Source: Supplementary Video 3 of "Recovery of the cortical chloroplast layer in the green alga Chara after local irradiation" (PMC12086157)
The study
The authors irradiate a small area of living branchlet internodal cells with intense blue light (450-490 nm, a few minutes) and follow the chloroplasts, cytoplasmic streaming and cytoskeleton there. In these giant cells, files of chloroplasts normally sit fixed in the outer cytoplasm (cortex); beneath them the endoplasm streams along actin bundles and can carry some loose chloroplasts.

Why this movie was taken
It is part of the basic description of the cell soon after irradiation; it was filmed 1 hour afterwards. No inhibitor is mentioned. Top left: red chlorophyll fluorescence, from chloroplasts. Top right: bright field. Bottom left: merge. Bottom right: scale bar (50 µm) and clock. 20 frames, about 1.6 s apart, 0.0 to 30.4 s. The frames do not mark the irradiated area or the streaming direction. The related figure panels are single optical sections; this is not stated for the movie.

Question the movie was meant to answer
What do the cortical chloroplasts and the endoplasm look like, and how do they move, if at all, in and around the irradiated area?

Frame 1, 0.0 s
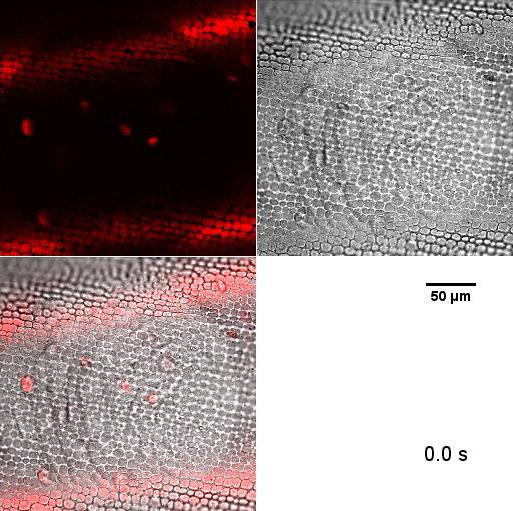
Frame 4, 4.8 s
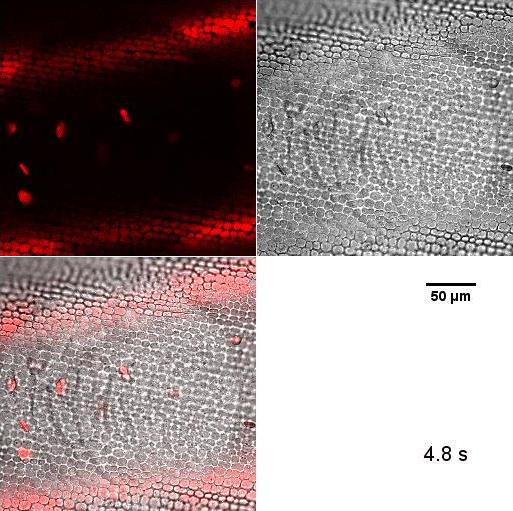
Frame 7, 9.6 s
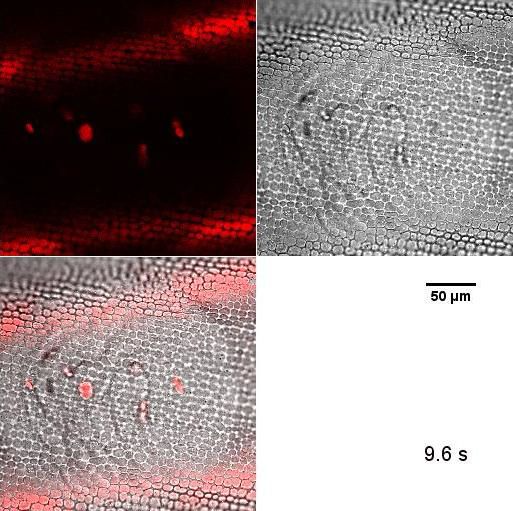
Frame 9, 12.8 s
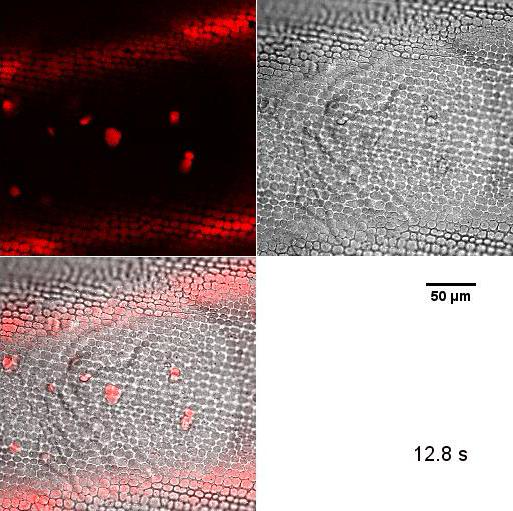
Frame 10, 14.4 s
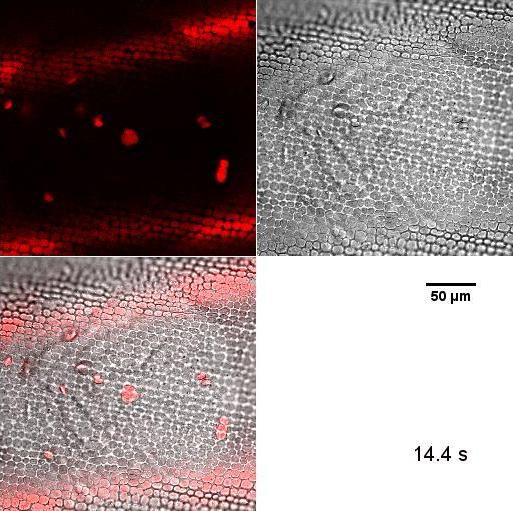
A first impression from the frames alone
A moving stack of curved folds exists only where the flow is slow. Seen: dark curved bands spaced about 20 µm, bowing upstream, persist as a stack while single folds drift at roughly the speed of nearby chloroplasts and fade downstream. The stack stays while its members move, so new folds must form upstream. Inference: the tonoplast or a viscous endoplasm surface buckles under compression where flow brakes, then is pulled flat where it speeds up. The bow shows a centre lagging behind the sides. Fold spacing could then report layer thickness and stiffness, a mechanical readout obtainable without a label. ER sheets or accumulated membrane are alternatives.

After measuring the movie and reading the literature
Cell fluid ripples where its flow slows
In one giant algal cell whose flow was locally slowed by strong light, a train of curved ripples in the moving inner layer drifts with the flow through the slow zone and loses contrast where the flow speeds up again.

First the limits: this is one cell and one movie, without a depth view, membrane label or second slow window. What makes the folds is therefore untested.

In Chara, endoplasm is pulled along actin beneath a fixed layer of chloroplasts. Strong blue light weakens the pull locally, and endoplasm is then pushed through the patch from outside. Once the static chloroplast pattern is subtracted, 20 of 20 frames show a stack of curved folds in the upstream half of the patch. They are not in the wall or cortex, which hold still to a quarter of a pixel. They move at 8.5-9 µm/s with one clear matching peak, close to loose chloroplasts at the same places (9.0 against 9.6 µm/s; 6 of 8 tracks slightly slower). The stack stays while its members drift, so new folds must keep arriving from upstream. Members change shape: patches keep similarity above 0.5 for 0-4 frames (5 patches).

Along the axis contrast rises over the first 40-60 µm, then drops fourfold while flow rises from 8.5 to nearly 20 µm/s (rho -0.97 over 10 non-independent bins; fastest speeds rest on weak matches). Four of five followed patches ended clearly weaker. A recovered window in another movie shows no folds. This fits material piled up where it brakes and flattened where it accelerates.

Several measurements go against a tidy version. Folds persist on flanks flowing at about 9-12 µm/s, so 'only where slow' is too strong. Gaps between neighbours widen downstream, but autocorrelation does not confirm it and finds no real wavelength, so spacing is no gauge of thickness or stiffness. Contrast also correlates weakly with chloroplast sharpness (rho -0.61, p=0.06). Folds enter already tilted, so their bow is mostly not made within the view; they parallel the window rim only roughly, and this fails downstream. Strong braking, if present, lies outside the frame.

The paper knows the object. Figure 2H, from this field, points to 'bulges (uneven distribution of endoplasm beneath the window)', and the text blames local retardation. In what I read it does not describe an ordered train, its drift or its fading. Ten searches and four other opened papers found no such report, though classic streaming literature is thinly covered.

Conclusion: a real, moving pattern in one cell, extending a feature the authors named. Thick and thin endoplasm, a buckling tonoplast and ER sheets remain open. Sizes carry a 20% doubt from conflicting bar labels. A labelled tonoplast in xz across the upstream rim would decide.

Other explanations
(a) Irregular lumps of endoplasm drawn into arcs by sideways shear, no sheet buckling: about 25%. For: irregular spacing, changing shapes, the authors' word 'bulges'. Against: long continuous cross-flow folds already curved at entry, though shear upstream of the view could do this.
(b) ER sheets or aggregated membrane: about 10%. No label tests it.
(c) Wall, plasma membrane or cortex folds: under 2%; cortex static to 0.25 px while folds move about 14 µm per frame.
(d) Optical or scanning artefact: under 3%. A slow scan gives a one-way tilt, not a bow (inference). Cortical focus is nearly uniform, but a change in depth of the moving layer could cause part of the fade; contrast and sharpness do correlate weakly (rho -0.61, p=0.06).
(e) Frame-rate aliasing: excluded by the single matching peak and by chloroplast speeds.

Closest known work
Nearest: PMC12086157 (source, opened): same cell, same folds, named bulges from retarded streaming. Left as new: their order as a transverse train, their advection with the flow, and their loss of contrast downstream.
PMC4493373 (opened, passages): same group and window method, streaming temporarily impeded; no endoplasmic folds in the passages returned.
PMC1190192 (opened, passages): labelled tonoplast folds in tobacco cells, including under osmotic stress; no flow compression.
PMC4690613 (opened): Nitella streaming profile; no match for tonoplast or fold.
PMC12329210 (opened, passages): streaming and vacuole review; nothing on flow-driven folds in the passages returned.
PMC10866705 (not opened; abstract opening): flow friction deforms the ascidian oocyte; an animal cousin.
Kamitsubo 1972 and other classic work were not available to read.

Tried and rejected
Drift: negligible. Aliasing: rejected. Cortical focus loss as sole cause of fading: unlikely, weak correlation noted. Regular wavelength: not found. Widening downstream: neighbour gaps say yes, autocorrelation does not, so left open. Folds clearly faster than chloroplasts (first automatic links): not upheld in local comparison. Bow made by lag within the view: mostly not, tilt present at entry; lag before the view untested. Upstream braking: not measurable; entry matching is weak (NCC 0.28), and one possible chloroplast step of 30 µm in a frame at the left edge (frames 13-14) may be faster inflow or a mislink. My earlier fold lifetime of 6-11 s was too generous and is replaced by patch similarity.

